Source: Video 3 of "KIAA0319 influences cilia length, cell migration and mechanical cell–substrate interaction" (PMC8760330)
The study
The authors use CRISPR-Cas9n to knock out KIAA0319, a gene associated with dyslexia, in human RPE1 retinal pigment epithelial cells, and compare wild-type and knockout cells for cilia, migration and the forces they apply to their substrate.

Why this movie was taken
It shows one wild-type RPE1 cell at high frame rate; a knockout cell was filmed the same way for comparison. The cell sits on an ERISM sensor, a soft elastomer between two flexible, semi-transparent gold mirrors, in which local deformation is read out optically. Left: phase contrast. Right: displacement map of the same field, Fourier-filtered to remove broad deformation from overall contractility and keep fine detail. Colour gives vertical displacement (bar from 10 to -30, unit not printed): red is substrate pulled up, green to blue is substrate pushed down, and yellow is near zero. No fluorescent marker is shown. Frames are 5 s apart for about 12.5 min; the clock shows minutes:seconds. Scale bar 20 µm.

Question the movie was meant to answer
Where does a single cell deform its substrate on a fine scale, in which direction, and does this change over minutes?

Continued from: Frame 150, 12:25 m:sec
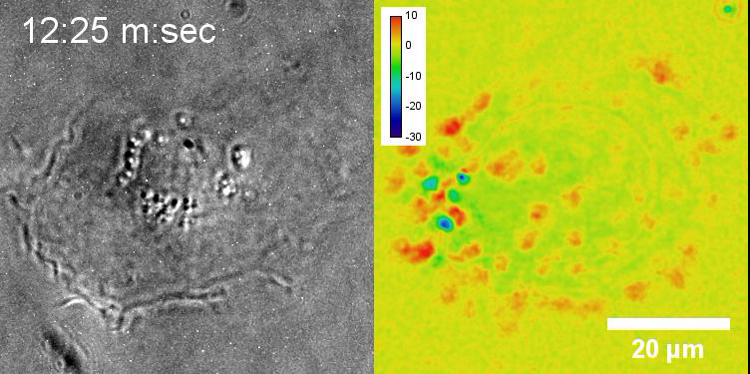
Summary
This RPE1 cell stays largely in place while rebuilding its edge and adjusting force at recurring sites. It pulls up at patches around its periphery and beneath its body, probably integrin adhesions under actomyosin tension. Its strongest pushes cluster at one end among pulls. Ruffles there, on the flank and on the opposite margin rise or collapse within 5–50 s, probably through local actin assembly and disassembly; over the whole movie, local ruffling and local pull show no consistent link within about 20 s.

Most pulls persist, but the pushes fluctuate. The deepest site halves by 03:00, recovers within 30 s into a deep pair by 03:35, and the pair shallows by 05:10. The upper-corner push loses focus by 03:35, refocuses by 05:40, then weakens from 07:20 as the deepest site recovers by 08:25. Several pushes ease by 10:50 and reload from about 11:25; the deepest starts easing by 12:25. Neighbouring pushes mostly change independently, whereas a push and a pull beside it often change together. Late on, granules lie about 2 µm nearer the flank, where part of the grip has moved outward, but the cell has not translocated.

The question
The movie answers partly: clearly for location, direction and change in this cell, but not for mechanism. Upward pulls lie in patches around the margin and more weakly under the body. Strong downward pushes, each about 2–3 µm across, are concentrated just behind the ruffled edge at one end (00:00). Their locations largely recur while their depths change over tens of seconds to minutes (02:00, 03:00, 08:25, 12:25), and a few faint pushes vanish within 5–10 s (04:10, 10:05). Filtering removes broad contractile deformation, so the map does not show total force; the printed scale lacks a unit, and the deepest push reaches its floor around 01:15–02:35. Other Fourier-filtered ERISM maps, of fibroblasts, show a rim of upward deformation with downward deformation along it, attributed to peripheral focal adhesions (PMC12643016). Captions to this study's companion movies instead attribute local vertical forces in some cells to actin-rich protrusions. Without adhesion or actin markers here, podosome-like pushing and adhesion tilting remain unresolved. One wild-type cell cannot show the effect of KIAA0319 loss.

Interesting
1. The cell reloads push sites after they lose depth, including the deepest site by 03:30, the upper-corner site by 05:40 and the site between them by 11:55. Where a push fades, the pull beside it often fades too, most closely on the outer side of the deep pair (03:35–05:10). A lasting scaffold carrying coupled push and pull is probable (moderate confidence). Imaging paxillin, vinculin and F-actin with ERISM, then acutely inhibiting myosin or Arp2/3, would help separate tilting adhesions from podosome-like structures.

2. The cell raises and collapses large ruffles with little consistent change in nearby vertical force. They probably lift free of the substrate (moderate confidence; lateral force is not shown, and slower coupling could be missed). A membrane label with ERISM and traction microscopy would test this.

3. The cell may be moving its grip outward before its body moves. On the opposite margin, a strong pull weakens, sharply at 08:25–08:40, while one about 8 µm farther out strengthens; near the indented end of the flank, a pull disappears after 10:15 while one about 7 µm farther out appears under the advanced ruffle. The granules drift toward the flank meanwhile (low to moderate confidence; two pairs of sites). Longer tracking of labelled adhesions and cell outline would test whether migration follows.

